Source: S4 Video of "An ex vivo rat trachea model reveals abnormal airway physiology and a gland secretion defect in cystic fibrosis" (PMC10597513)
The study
The authors cut open tracheae from wild-type and CFTR−/− rats, pin them on a gelatin sponge at an air interface, keep them in culture, and examine airway surface, cilia, mucus and glands over time.

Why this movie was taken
It belongs to a series in which the same explanted trachea was imaged at several ages in culture. The caption says 12 days after explanting, but the text lists days 5, 9, 14 and 21, so this is probably day 21. Genotype is not stated for this file. It is a single-panel, label-free cross-section by micro-optical coherence tomography (μOCT): brightness is reflected light, with no dye or marker. The paper's matching figure labels cilia, epithelium, lamina propria and submucosa, but nothing is labelled in the movie. Methods give 40 frames per second at acquisition; 151 frames would be about 4 s if none were dropped. No clock or scale bar is printed.

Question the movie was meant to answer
At this age in culture, what do the tissue layers look like, and is there ciliary movement at the surface, and where?

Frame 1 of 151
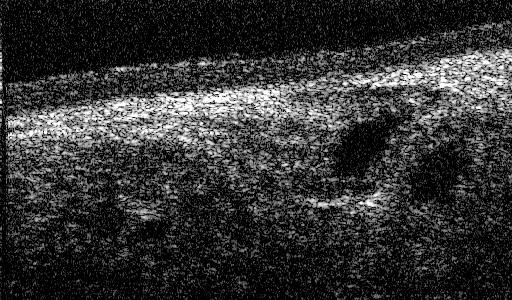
This is a rat tracheal wall kept alive at an air interface, its ciliated and secretory cells still resting on their own connective tissue. In a working airway, CFTR helps supply the chloride and bicarbonate that hydrate the surface and let mucins unfold, while dynein-driven cilia, typically beating several to more than ten times per second in rodents, sweep mucus along. The movie asks whether the layers and that beating survive weeks in culture; genotype is unstated, so no CFTR effect can be read from it alone.

The wall is still layered. A continuous, weakly scattering band facing the lumen is most likely the epithelium, and its patchy, brighter free edge is where cilia should lie, though single cilia are not resolved. Beneath it, the strongly reflective band fits collagen-rich lamina propria, which grades into a dimmer submucosa as light is lost with depth. Two low-scattering spaces there, one slanting toward the surface, are probably fluid-filled gland lumens or ducts, although emptied vessels are possible; the reflective arc below could be a gland boundary or perichondrium. No separate mucus layer stands out above the epithelium. The epithelium appears retained, but one frame cannot show whether its cilia beat.

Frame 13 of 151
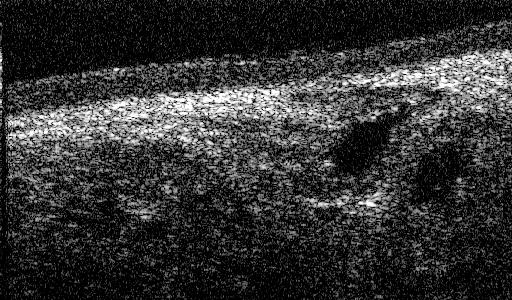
Over about 0.3 s, if no frames were dropped, the connective tissue holds still while the most noticeable fluctuation lies at the margins of the submucosal spaces. The lamina propria and the deep reflective arc keep their positions, so bulk tissue movement is an unlikely cause. The neck of the larger space, by contrast, narrows, widens and lengthens repeatedly, with reflections coming and going along its wall. It now tapers farther toward the surface, but its similar reach earlier in the interval argues against progressive opening. The taper strengthens the gland-duct reading, although no opening through the epithelium is visible.

Airway gland ducts can carry ciliated cells near their openings, so cilia beating along this lining, or secretion shifting inside, could produce such changes. Speckle noise remains a rival explanation. Reflections along the epithelial free edge also brighten and fade, which would fit beating surface cilia, but no regular stroke or mucus transport can be followed yet.

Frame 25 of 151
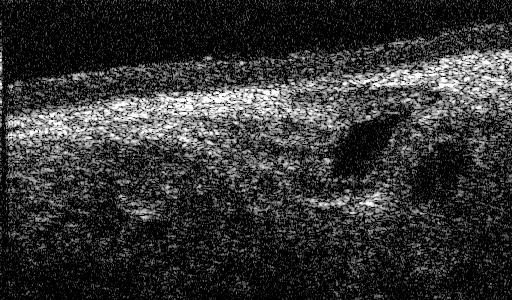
The strongest evidence for activity is still at the duct-like neck of the larger submucosal space, where something in or on the wall moves within tens of milliseconds while its surroundings hold still. The neck goes from thin and drawn out to shorter and broader, but its outline varies both ways in between, so the duct is not steadily opening. A bright reflection just beyond its tip stands out for about 0.15 s, drops out, flares for a single frame and is faint at the end, while the lamina propria and the deep arc keep their places.

Stationary tissue should give a fairly stable speckle pattern, so changes concentrated at the neck make pure noise less likely, though not excluded. An explant has no blood flow, and airway smooth muscle typically shortens over seconds, so motion in or on the cells lining the space is the better guess, with beating cilia or stirred secretion as possibilities. Reflections also come and go along the epithelial free edge, compatible with surface beating, but without a traceable stroke or mucus transport.

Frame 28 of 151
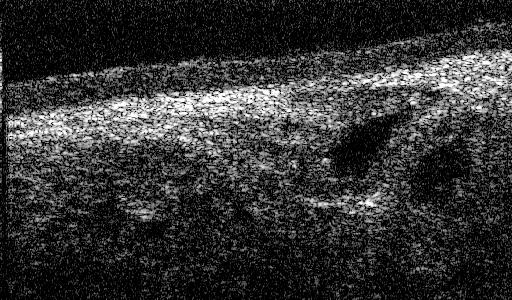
Over about 75 ms, roughly one beat for cilia working near 10 Hz, the wall makes no lasting change. The larger submucosal space keeps its body, and its neck is a little longer and thinner at the end, within the range it has already covered. A reflection beside its deep end persists throughout, and the deep arc and lamina propria stay put, so the gland is neither emptying nor contracting visibly.

The lamina propria keeps nearly the same speckle from frame to frame, as fixed collagen should, and the connective tissue near the space mostly does too, whereas the lining of the neck is largely redrawn each time. Noise alone should disturb equally bright connective tissue as much, so something in or on that lining is moving. Organelles moving inside living epithelial cells can renew speckle within 1 to 30 ms (in bladder, PMC8363479), so this need not mean cilia.

The epithelial free edge goes from bumpy to more even, which could be cilia caught at different phases of their stroke, but three frame steps cannot show a repeat or a direction.

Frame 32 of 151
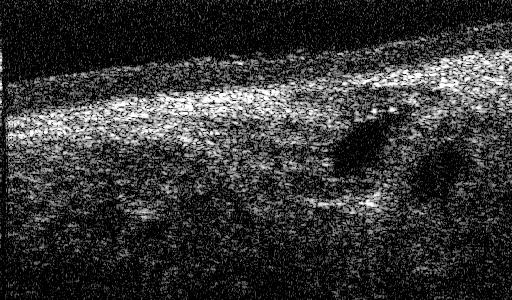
The lining of the duct-like neck gives its first hint of a repeat: over about 0.1 s, a reflection on its lumen-facing side flares, fades for two frames and returns at almost the same spot, now with a second one nearer the tip. That spacing, about 75 ms, would correspond to roughly 13 Hz, plausible for airway cilia at body temperature. Beating duct cilia or a strand of secretion tethered among them could swing in and out of the imaging plane this way. One recurrence does not establish a rhythm, though, and the reflection beside the deep end also fades and returns, so chance speckle remains possible.

At the epithelial surface, small reflections appear along and just above the free edge at changing sites, compatible with cilia tips or flecks of mucus, but none can be tracked as moving along it. The space keeps its body and the lamina propria and deep arc hold still, so no contraction or emptying is visible.

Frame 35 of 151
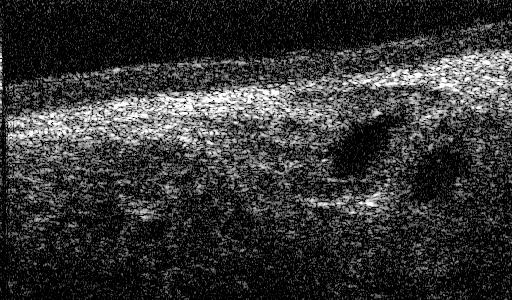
The duct-like neck gives its clearest sign yet of rhythmic activity. The reflection on its lumen-facing wall dims, is lost against the wall two frames later, and is back at almost the same spot by the end. With the earlier return, this makes three flares about 75 ms apart, so the roughly 13 Hz interval has now repeated. Ciliated duct cells, or mucus tethered among their cilia, could swing through the imaging plane at that rate, and so could moving contents of the lining cells by chance. Three flares are still few, sampling at 40 frames per second could disguise a faster beat, and the second reflection nearer the tip does not return with the first.

The epithelial free edge loses the flecks that stood just above it and becomes a more even line, without the same recurrence. Surface beating therefore remains plausible but unproven. The lamina propria, deep arc and body of the space hold still to the eye; the whole field trembles slightly at about 6.6 Hz, by far less than the width of these reflections, so this does not readily explain the flares.

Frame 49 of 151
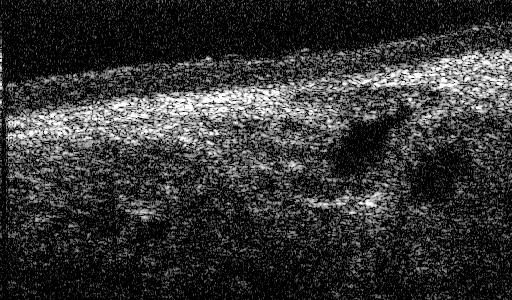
The duct-like neck does not keep its 75 ms interval over this 0.35 s, so the 13 Hz reading gets weaker. The reflection on its lumen-facing wall is gone two frames later and is weak at most of the times that cycle predicts. A compact flare comes back at the same spot only after about 0.25 s, off that schedule, with others at the tip and just beyond it in between. A reflection beside the space, beyond its deep end, also strengthens and fades, which shows that such flicker need not come from cilia.

The airway surface offers a better candidate for beating. A low, fuzzy tuft rises above the epithelium near the larger space's deep end, and the lamina propria directly beneath it brightens three times here, about 0.1 s apart, continuing a pulse of roughly 8 to 9 per second since the start. The collagen keeps its pattern while it pulses, so light crossing beating cilia on its way in is a likely cause. The neck ends long and thin, within its earlier range, and neither emptying nor contraction is visible.

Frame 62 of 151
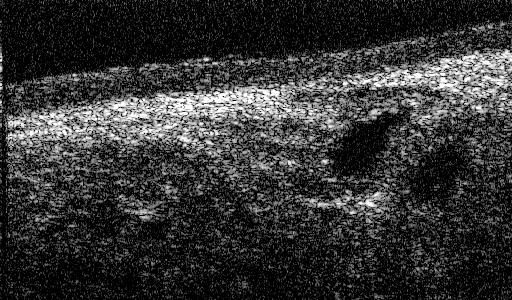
Cilia on the airway surface are probably beating, at least under one low tuft near the larger space's deep end. The lamina propria beneath it brightens about every 0.1 to 0.13 s, three or four times over this 0.3 s, and has kept that 8 to 9 Hz pulse for 1.5 s. Collagen cannot move so, and its pattern stays put, so cilia modulating the light above it are the simplest explanation. The rate is compatible with airway cilia (10.6 Hz in pig trachea by the same imaging, PMC3553101).

The reflection just beyond the neck's tip is strong on about every second frame for six flares, then weakens. That alternation sits at the fastest rhythm this frame rate can represent and may be chance, so it gives no beat frequency. The lumen-facing wall lights up late in the interval, for at least two frames. The neck blunts and draws out again.

Along the epithelial free edge, a bright fleck fades and one reappears nearby, favouring something attached, such as a ciliary tuft, over mucus carried along. The layers and both spaces show no contraction or emptying.

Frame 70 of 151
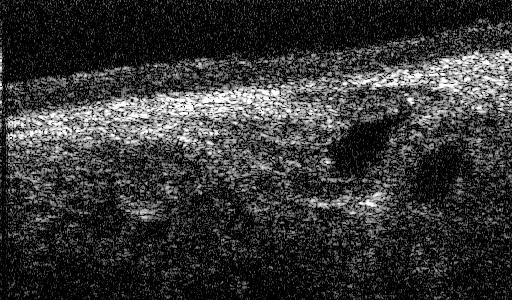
Over about 0.2 s the wall keeps its structure, and the flicker around the duct-like space spreads over its whole margin. The neck's lumen-facing wall is bright for the first two frames, then goes dark. The reflection just beyond the tip is strong early, fades, partly recovers, fades again and is bright at the end; the one beside the deep end rises and falls at roughly the same moments. A shared shift of the tissue out of the imaging plane is an unlikely cause, because the lamina propria keeps its fine speckle throughout. So few cycles may match by chance, and living cells lining the space, with moving contents, cilia or secretion, could each flicker on their own.

At the surface, the lamina propria beneath the low tuft keeps pulsing about every 0.1 s, which continues to fit beating cilia above it. The bright fleck elsewhere on the free edge has faded, with no mucus seen travelling from it. The body of the space persists, giving no evidence of emptying.

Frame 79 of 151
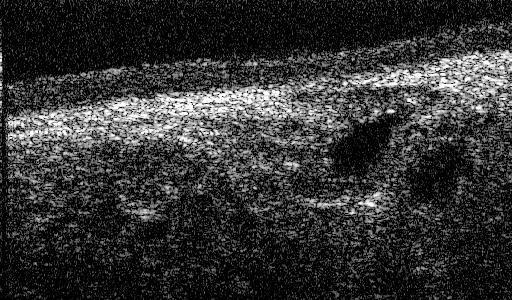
The lining of the duct-like neck flickers with a slower spacing than before. A reflection on its lumen-facing wall is bright early, weak about 75 ms later and bright again after 150 ms, at the end, when a second spot nearer the tip is lit too. Counting the earlier flares since the wall lit up 0.4 s ago, the returns are 125 to 150 ms apart, or about 7 per second. Ciliated cells in the lining, or secretion tethered there, could do this; so could a short run of chance in a lining whose speckle is always being renewed.

The reflection beyond the tip recovers while the one beside the deep end has faded, so their earlier pairing does not hold. The neck lengthens and ends blunter, within its earlier range.

At the airway surface, the pulse beneath the low tuft persists, and a second patch farther from the gland spaces now shows its own slower pulse, near 5 per second. Neighbouring patches beating at different rates fit cilia on separate cells better than a vibration of the whole tissue. No mucus transport can be traced, and neither contraction nor gland emptying is evident.

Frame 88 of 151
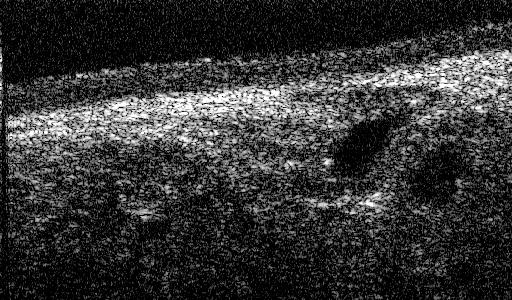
The neck's lumen-facing wall keeps the slower rhythm of the last interval for another turn. Its reflection is bright at the start, is lost while one beside the deep end brightens, and returns about 150 ms after the start before fading. That is the interval already seen, about 7 per second, so the 13 Hz reading can be set aside in favour of the slower one. The deep-end reflection flares as the neck fades, but over so short a time this alternation may be chance.

Rhythmic cilia or tethered secretion at the neck are now more plausible, although in pigs the cuboidal gland duct lacks ciliated cells while human ducts have them (PMC8794846), and the rat duct here is unidentified. Surface epithelium dipping into the duct mouth would also carry cilia.

Along the epithelial free edge, flecks stand out again at sites used before, compatible with ciliary tufts, and the pulse beneath the low tuft continues. No mucus transport can be traced. The wall's layers and both spaces persist, showing no contraction or emptying.

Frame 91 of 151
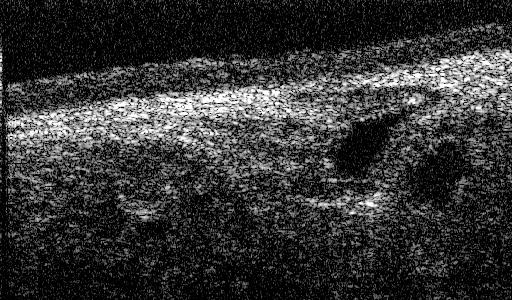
The two ends of the duct-like space do not keep alternating. Over about 75 ms, the reflection beside the deep end is lost one frame on, while the neck's lumen-facing wall is also without a distinct one. A frame later the neck reflection flares as the deep one partly recovers, and by the end the neck has lost its flare while the deep one lingers faintly. Dark together and then lit together, they look independent. The neck flare comes about 0.1 s after the last pair, a little early for the 150 ms rhythm, and one frame cannot confirm or break it.

The lamina propria keeps its speckle through the same frames, so the tissue is not tilting. The flickering margin is therefore better explained by separate living cells along the wall, with moving contents, cilia or secretion, than by one tissue motion. The reflection beyond the neck's tip strengthens and persists, marking a site that lights up repeatedly.

Flecks along the epithelial free edge fade into a more even line, without traceable mucus transport. The layers and both spaces persist, with no sign of contraction or emptying.

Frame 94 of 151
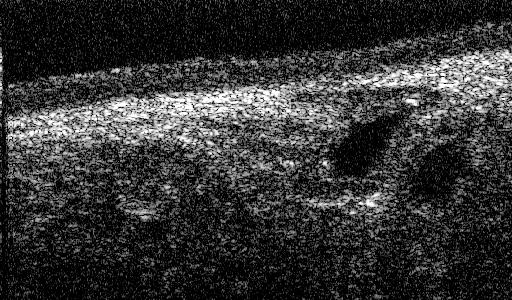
The gland-like space is essentially unchanged over about 75 ms, and the reflections around it come from fixed sites with restless contents. The one beside its deep end stays at the same spot, dims and ends compact and bright. The one beyond the neck's tip weakens and recovers in place. Stationary collagen is an unlikely source, because the lamina propria and nearby connective tissue keep most of their speckle from frame to frame while these sites are largely redrawn. They are probably cells of the gland or duct wall, or cells beside it, whose internal motion renews the speckle as fast as in other living epithelia (PMC8363479). Another bright point in the tissue nearby behaves the same way.

The neck's lumen-facing wall shows no strong flare here, which the 150 ms rhythm allows in so short a window. The neck broadens briefly and tapers again, within its usual range.

At the epithelial free edge, the brightest fleck at the end stands at a site that has lit up repeatedly, which favours an attached ciliary tuft over mucus passing by. No transport is shown.

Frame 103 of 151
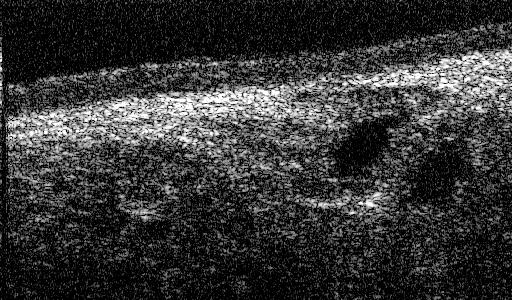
The neck of the larger gland-like space keeps its slow rhythm a little longer, then loses it. A spot on its lumen-facing wall is bright again about 50 to 75 ms into this 0.23 s interval, roughly where a cycle near 7 Hz should bring it. A curved reflection then follows the wall at about 125 ms and is gone one frame later, suggesting a stretch of lining or a mucus strand on it. By the end, when the next return is due, the wall is dark. Over the preceding 0.9 s the flares form the neck's longest run of repeats so far. The slight tremor of the whole field has a similar rate but was strongest earlier, when the neck was irregular, so it is probably not the cause. Beating cilia or tethered secretion remain possible.

The reflections beyond the tip and beside the deep end each fade, return and are indistinct at the end. The neck finishes fainter and the body looks rounder, probably because speckle fills the narrow tip, since it was long and clear 50 ms earlier.

Flecks along the epithelial free edge return to earlier sites without mucus transport. The layers and both spaces persist.

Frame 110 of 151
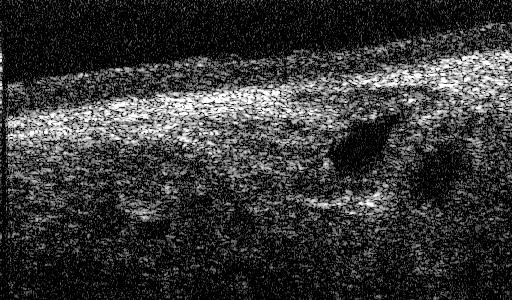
The larger gland-like space keeps its form over about 0.18 s, and its neck is long again one frame into the interval. That recovery is too quick for a duct reopening, and it supports speckle having hidden the narrow tip last time.

The reflections beside the deep end, on the neck's lumen-facing wall and beyond the tip brighten together in that same frame, but then go separate ways. The neck spot drops out, is back two frames later along with a streak nearer the tip, drops out again and returns more weakly near 125 ms. This is irregular, faster than the earlier run at about 7 per second, and gives no beat frequency. Its site stays fixed, so cells of the lining with restless contents explain it most simply, with cilia or secretion there still possible.

Along the epithelial free edge, flecks stand out midway and then fade into a more even line. They sit at sites that have lit up before, and the pulse beneath the low tuft near the deep end carries on, as beating cilia there would produce. No mucus transport is visible. The layers and both spaces persist.

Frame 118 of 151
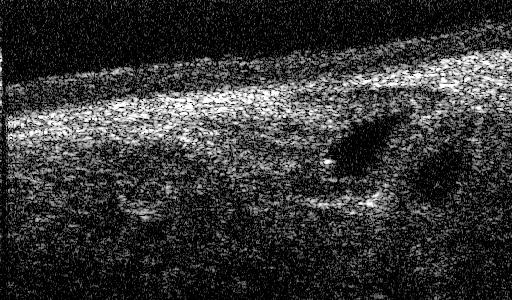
The larger gland-like space holds its form over about 0.2 s, and the reflections around it keep changing independently at fixed sites. The one beside its deep end is present early, is nearly lost about 125 ms in, then returns at the same spot and ends compact and bright. The one beyond the neck's tip peaks about 100 ms in and has faded by the end. Independent timing argues against one tissue movement, and the lamina propria keeps its speckle meanwhile, so restless cells in or beside the gland wall are a better source than connective tissue fibres.

A small reflection on the neck's lumen-facing wall builds, persists for roughly 75 ms, disappears for a frame and is compact again at the same spot one frame later, before going dark. This shows no steady beat.

At the epithelial free edge, the brightest fleck returns several times to one site, which marks an attached structure such as a ciliary tuft better than passing mucus. Beneath the other tuft, near the deep end, the connective tissue continues its pulse at 8 to 9 per second, so surface beating probably persists. No transport is visible.

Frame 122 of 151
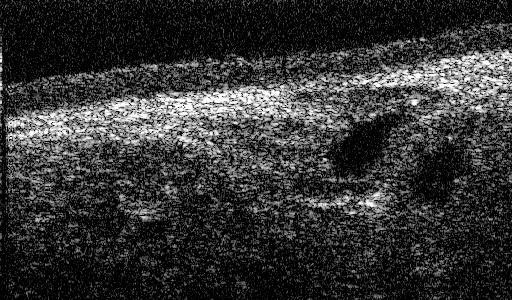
The tissue around the larger gland-like space changes over about 100 ms without a beat that can be timed in so short a window. The reflection beside its deep end drops at once from its flare to a modest brightness and is weakest at the end, while the one beyond the neck's tip goes from a faint streak to a compact bright spot. Such opposite trends have not lasted before, and the lamina propria keeps its speckle, so a tilt is unlikely. The tip reflection also changes shape and shifts slightly as it brightens, as several small moving structures within one speckle would do; organelles inside wall cells are a reasonable guess, with noise contributing.

The neck stays long. A reflection on its lumen-facing wall, nearer the tip, flares for one frame midway and is gone in the next, so cilia there are neither supported nor excluded. At the epithelial free edge, an early fleck fades and a short curved reflection appears elsewhere at the end. It could be a ciliary tuft or a mucus strand, but no movement links the two. The layers and both spaces persist, without contraction or emptying.

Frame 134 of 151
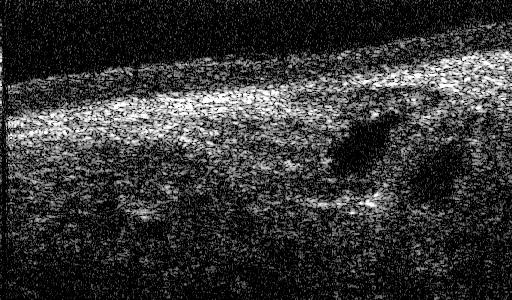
The airway surface, more than the gland neck, carries the sustained rhythm over this 0.3 s. Beneath the low tuft near the deep end, the lamina propria goes on pulsing at roughly 8 to 9 per second, and patches farther along the surface pulse at about 4 to 5 per second, as they have for much of the recording. Separate rates at separate places fit groups of ciliated cells beating on their own.

At the duct-like neck, the reflection beyond the tip is bright at the start, gives way about 50 ms later to one on the neck's lumen-facing wall, returns, and then yields to a smaller streak nearer the tip. One more exchange follows, but the neck wall is bright at the end, when a steady 100 ms cycle should have lit the tip. Cilia or tethered secretion could do this; so could moving contents of the wall cells. The reflection beside the deep end recovers by mid-interval and persists near its old site, ending lit alongside the neck, which favours a local, attached source.

At the epithelial free edge, the curved reflection is lost quickly and flecks return at familiar sites, without traceable mucus transport. The layers and both spaces persist, without contraction or emptying.

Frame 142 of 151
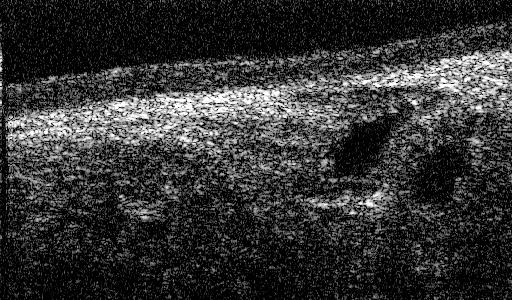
The wall of the larger gland-like space again flickers locally. The reflection on the neck's lumen-facing wall is bright at the start, stretches along the wall a frame later and has faded by about 100 ms. A compact spot returns for one frame at about 150 ms, the interval of the earlier run near 7 per second, and is gone in the next. One return is only a hint, but it keeps intermittent ciliary or secretory motion at the neck in play. The reflection beside the deep end weakens midway and is faintly back at the end, while the one beyond the tip finishes bright. Their separate timing at familiar sites favours individual cells of the wall over a shared tissue movement.

The neck stays long and the space keeps its body, so no contraction or emptying is evident. At the epithelial free edge, flecks return to sites they have used before, compatible with ciliary tufts, and the connective tissue beneath the low tuft still pulses. No stroke is resolved and no mucus transport can be followed.

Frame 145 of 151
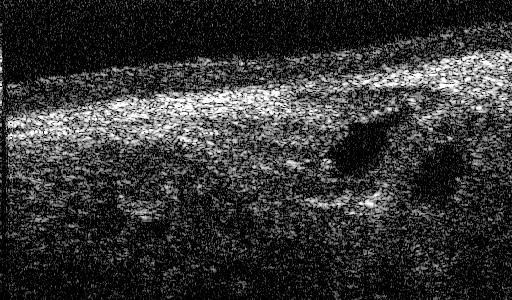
Reflections at the gland-like space keep changing separately over about 75 ms, without a rhythm that so short a window could show. The one beyond the neck's tip is bright, vanishes a frame later, returns compactly at nearly the same spot, then dims. A 20 Hz cycle would look like this, but that is the fastest rhythm 40 frames per second can represent, so a single return cannot separate beating from renewed speckle. As it dims, a beaded streak strengthens along the neck's lumen-facing wall, perhaps a stretch of lining or a mucus strand, and the neck looks thinner, within its usual range.

A reflection at the deep-end margin stays visible throughout, while another, farther into the tissue, reappears, weakens and ends bright. My earlier "deep-end reflection" may have merged these two. The collagen around them keeps its speckle, so both are probably cells with moving contents, where cilia are not needed.

Along the epithelial free edge, small flecks come and go at recurring sites, as attached ciliary tufts would show, without traceable transport. The layers and both spaces persist, with no contraction or emptying.

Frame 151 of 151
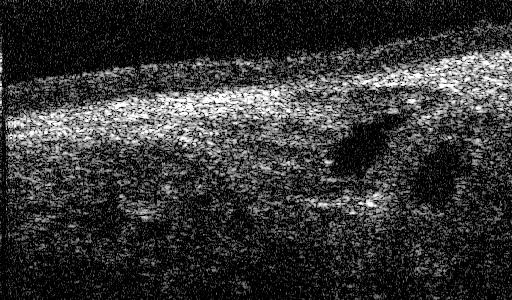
The tracheal wall ends the movie with its layers and both submucosal spaces intact. In these last 150 ms the beaded streak on the neck's lumen-facing wall fades, then that wall flares again just as the reflection beyond the tip drops out. The tip reflection flares midway, is lost a frame later and is bright once more at the end, with a spot on the wall nearer the tip. The deep-end margin fades and recovers on its own timing. Independent changes at fixed sites again suggest separate living cells in or beside the gland wall.

Over the whole movie, the surface epithelium does show rhythmic activity. The tissue beneath one tuft near the larger space pulses at about 8.7 Hz from start to finish, and patches farther along the surface pulse near 5 and 4 Hz, assuming 40 frames per second. These local rates, unlike the slight 6.6 Hz tremor of the whole field, are best explained by groups of beating cilia, although single cilia are not resolved and no mucus transport can be followed. The gland neck has a weaker rhythm near 7 Hz, mostly in the middle of the movie. With genotype unstated, none of this can be assigned to CFTR.

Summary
An airway wall normally couples hydration to transport: CFTR-dependent chloride and bicarbonate secretion supports the liquid layer and mucin unfolding, glands add fluid and mucus, and dynein-driven cilia sweep the mucus away. This explant keeps the architecture for that system in a weakly scattering epithelial band, a strongly reflective, probably collagen-rich lamina propria and a dimmer submucosa. Two low-scattering spaces, probably gland lumens or ducts, persist from 0 to about 3.75 s, assuming 40 frames per second. Neither visibly empties or contracts.

The surface is rhythmically active in patches. Under one low tuft near the larger space's deep end, the lamina propria pulses at about 8.7 Hz throughout, and patches farther along the surface pulse near 5 and 4 Hz. Beating cilia modulating the light explain this best. The neck of the larger space has a weaker rhythm near 7 Hz, mostly from about 1.5 to 2.4 s (frames 62–97); an earlier run of flares 75 ms apart (frames 29–35) did not last. Lamina propria keeps its speckle from frame to frame, while the epithelium and sites around the spaces renew theirs, as living cells with internal motion would.

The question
The layers are clear throughout, and comparing frames 1 and 151 shows a continuous epithelial band above lamina propria and submucosa, with two gland-like spaces and a deep reflective arc. Layer names are inferred from position and reflectivity. Ciliary movement is probably present at the epithelial free edge, in separate patches at roughly 4 to 9 Hz, as well as under the tuft near the larger space. These rates differ from place to place, so the slight 6.6 Hz tremor shared by the whole field does not explain them, and the lumen above shows no comparable rhythm. Frames taken singly do not show a stroke, single cilia are not resolved, and no mucus transport could be followed. Beating at the gland neck is possible but less secure, because its rhythm is intermittent and close to the tremor's rate. No CFTR effect can be inferred.

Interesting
1. Neighbouring surface patches keep different rates, about 4, 5 and 9 Hz. Ciliated cells may have survived culture in separate groups with poorly matched beating, or temperature, liquid depth and mucus load may differ along the surface. Confidence is good that local rhythms exist and moderate that they are ciliary; rates above 20 Hz would be aliased. Faster en face imaging, with cooling and fixation as controls, would test this.

2. The lumen-facing wall at the neck of the larger space flares about every 150 ms in mid-movie. It could be surface-type epithelium dipping into a duct, ciliated duct cells or tethered secretion. Confidence is low: human gland ducts have ciliated cells but the cuboidal ducts of pigs do not (PMC8794846), and an empty vessel could look similar. Acetylated tubulin staining in matched serial sections would decide.

3. Sites at the neck, the tip and the deep end redraw their speckle between frames, whereas connective tissue of equal brightness mostly keeps it. They are probably living cells with intracellular motion, which renews epithelial speckle in 1 to 30 ms elsewhere (PMC8363479). Confidence is moderate; loss of the signal after fixation or ATP depletion would support it.

4. No separate mucus layer stands out above the epithelium, only low, dim caps along parts of its edge that may be cilia with thin liquid. Mucus may be thin, poorly scattering or lost during handling, or secretion may be low. Adding scattering particles and stimulating secretion with a cholinergic agonist would test it, ideally in both genotypes.

